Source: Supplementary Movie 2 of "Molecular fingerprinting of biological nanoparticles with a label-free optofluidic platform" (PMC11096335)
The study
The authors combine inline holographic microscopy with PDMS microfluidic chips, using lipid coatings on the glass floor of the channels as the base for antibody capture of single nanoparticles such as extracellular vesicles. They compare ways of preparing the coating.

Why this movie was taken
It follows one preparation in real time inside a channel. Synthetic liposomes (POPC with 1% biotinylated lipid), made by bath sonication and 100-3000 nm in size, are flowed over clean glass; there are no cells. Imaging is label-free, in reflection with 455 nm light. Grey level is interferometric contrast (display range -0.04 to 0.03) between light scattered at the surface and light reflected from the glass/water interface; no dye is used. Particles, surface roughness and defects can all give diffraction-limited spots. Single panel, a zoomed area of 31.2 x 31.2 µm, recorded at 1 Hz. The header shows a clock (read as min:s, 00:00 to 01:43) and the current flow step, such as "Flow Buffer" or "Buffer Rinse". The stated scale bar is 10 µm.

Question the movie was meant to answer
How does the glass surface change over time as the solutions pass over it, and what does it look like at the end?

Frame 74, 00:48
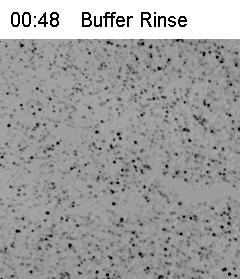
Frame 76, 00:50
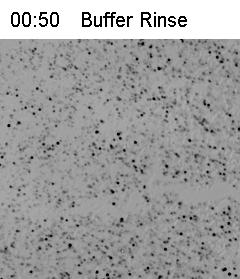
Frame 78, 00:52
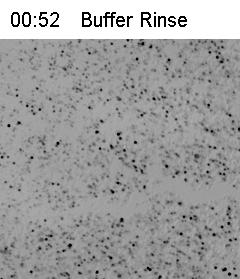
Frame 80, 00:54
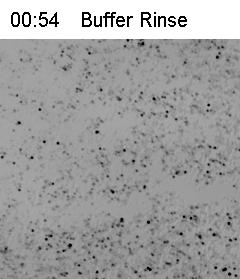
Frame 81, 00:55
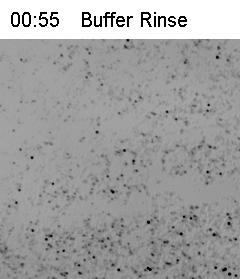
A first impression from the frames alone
The visible vesicles may not carry enough membrane to cover the glass they clear. Seen: the count peaks near 950 over about 970 µm², and nearly all are gone by 01:00. Inference by arithmetic: for these alone to form a complete bilayer, each must bring about 1 µm² of membrane, equal to a unilamellar vesicle about 0.57 µm across. If roughly 2,000 landed in all, the need falls to about 0.5 µm² each (about 0.4 µm across). Most spots are faint and diffraction-limited, so this is a demanding average though not impossible for a 100-3000 nm preparation. Either many liposomes too small to see also adsorbed, or a few large or multilamellar ones supplied most lipid, or membrane spread in from outside the field, or the final coating has gaps. The first option fits the rougher texture between spots compared with the smooth strip.

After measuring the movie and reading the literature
Visible vesicles look too few to coat glass
Far fewer liposomes are visible than a full membrane coat would seem to need, yet the one cleared strip we could test behaved as if coated, and the same count falls short even in the companion movie whose final coating is reported complete, so counting spots is not a reliable lipid budget.

A membrane coat needs as much membrane as there is glass. The reader counted about 950 liposomes on 970 µm² and asked whether they could supply it. Lipid mass cannot be measured here, so the question is only partly answerable.

The count is sound: 950-970 spots at a middling threshold, 1,130-1,230 with looser ones, nearly all gone by 01:00. The division is right too, about 1 µm² each. But it is a standing count. At least 2,705 detected landings lasted three frames or more, lowering the need to about 0.35 µm², and simulation suggests overlap hides half or more of the spots.

The companion movie is the key control. In 1 of 1 movie opened, 30 nm-extruded liposomes (DLS peak near 60 nm) give about 2,000 resolvable spots. By the same sum each must bring 0.47 µm², some forty times a 60 nm sphere, though the authors report a fully formed coating after peptide. Counting spots is therefore not a lipid budget.

Against that reading, my contrast budget stays open. Calibrated on Movie 1's earliest landings, Movie 2's detected landings total 16-73 µm², 2-8% of the field. The calibration spans fourfold, the display clips, and the paper warns against absolute sizing, so neither closure nor shortfall is proved.

The reader's favoured source, unseen small liposomes, is partly borne out. Gaps are about three times rougher than the cleared strip, but simulated 25-60 nm vesicles reach that roughness at 5-25% of a bilayer. Flattened or instantly rupturing vesicles escape this limit.

Is the cleared area coated? In the one strip that opened while liposomes still arrived, frames 70-80, 0 landed where 6.6 were expected from neighbouring gaps; looser masks gave 1 against 9.2 and 11.3. The same mask on early bare glass caught 428, and on smooth gaps before the strip opened 120, at normal rates. Against the slower bare-glass rate the evidence is weaker (P 0.008-0.02), and an earlier, cruder mask showed almost no difference. So the strip is non-adhesive, which fits a bilayer; coverage of the rest of the field is inferred. Most of 441 selected spots vanished in place within two seconds, which suggests rupture without excluding detachment.

The lipid's origin is untested. Influx from outside fits the strip meeting the field edge; large liposomes dominate DLS but are hardly seen.

The paper gives no budget in Figs 1-4 or Supp Figs 1-6. The nearest opened study saw fronts after about 20 vesicles/µm² of 118 nm size. What is left as new is a low visible density in one field: modest, and possibly ordinary.

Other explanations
Shares overlap because sources can add.
1. Unseen intact small liposomes supply most lipid (reader's favourite), ~20%. FOR: gaps 3x rougher than strip. AGAINST: randomly placed 25-60 nm vesicles equal to one bilayer give gap robust SD >=9 grey; measured 4.9, matching ~5-25% of a bilayer, <5% with the high calibration. Ordered, flattened or instantly rupturing vesicles escape this limit (inference).
2. Membrane from outside the field a major source, ~30%. FOR: strip reaches the right edge and widens; clearing sweeps upper left to bottom, 10th-90th percentile frames 82-86; DLS dominated by 2-3 µm objects. AGAINST: a local rupture cascade looks the same; nothing labels the lipid.
3. A few large liposomes inside the field, ~15%. FOR: ~75 unilamellar 2 µm spheres would suffice; one bright particle at the strip edge, frames 67-71. AGAINST: clipped blobs ≤6 px, bright blobs 0-1. Bursting within 1 s would be missed.
4. Resolvable gaps in the coating, ~10%. AGAINST: strip non-capture. Smaller gaps, and gaps outside the strip, untested.
5. Vesicles rinsed off rather than ruptured, ~10%. FOR: most clearing follows the rinse label, and in-place loss does not exclude detachment. AGAINST: strip opens ~7 s before the label (frame 67 vs 74); in Movie 1 the PBS rinse only reduces detections 2,001 to 1,897 in 34 s, though those liposomes are smaller; strip passivated.

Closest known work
Nearest opened: PMC11869362 (passages). POPC 118 nm vesicles on silica in flow: critical coverage ~20 vesicles/µm², then patches and an SLB front at 1.4 µm/s on planar silica, plus a lipid estimate for nanowires (~30% coverage, 20% surplus). Same: landing, patches, advancing front, asking whether lipid suffices. Different: extruded, 1% of vesicles fluorescent; here ~1.2 detected, perhaps 2-5 standing per µm², sonicated. Left as new: only the low visible density with a sonicated preparation, and direct non-capture by one cleared strip.
PMC5521307 (opened, passages): POPC sonicated vs extruded by DLS, QCM-D, FRAP, AFM; notes large multilamellar vesicles in sonicated samples and filters them out. No single-vesicle count or mass balance.
PMC2680641: title and abstract only (search). 
Not opened, so overlap untested: Andrecka 2013 and Mapar 2018 (seen as references); Johnson 2002 PMC1302412 (unavailable).

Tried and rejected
Whole-frame brightness as lipid measure: rejected, images are normalised and the median moves 146 to 153 and back.
Absolute size from theory: not used; clipping and phase.
Landing test 1, density-map mask: only 2-4 µm² of strip qualified; undecided.
Landing test 2, distance mask: frames 68-79 open areas captured 4.5 vs 5.6 per 100 µm², i.e. nearly no difference; this went against the claim but mixes strip with ordinary gaps.
Landing test 3, local-texture mask, then restricted to the strip with bare-glass and pre-strip controls: kept. Looser whole-field masks gave 4 and 14 events, not zero.
Non-landing after frame 86: not proof, supply stops too.
Random-vesicle fits: Movie 1 SD and gap texture match ~0.25-0.5 bilayer but its detection count does not fit; Movie 2 SD fits N~4,000-5,000 but its count fits fewer.

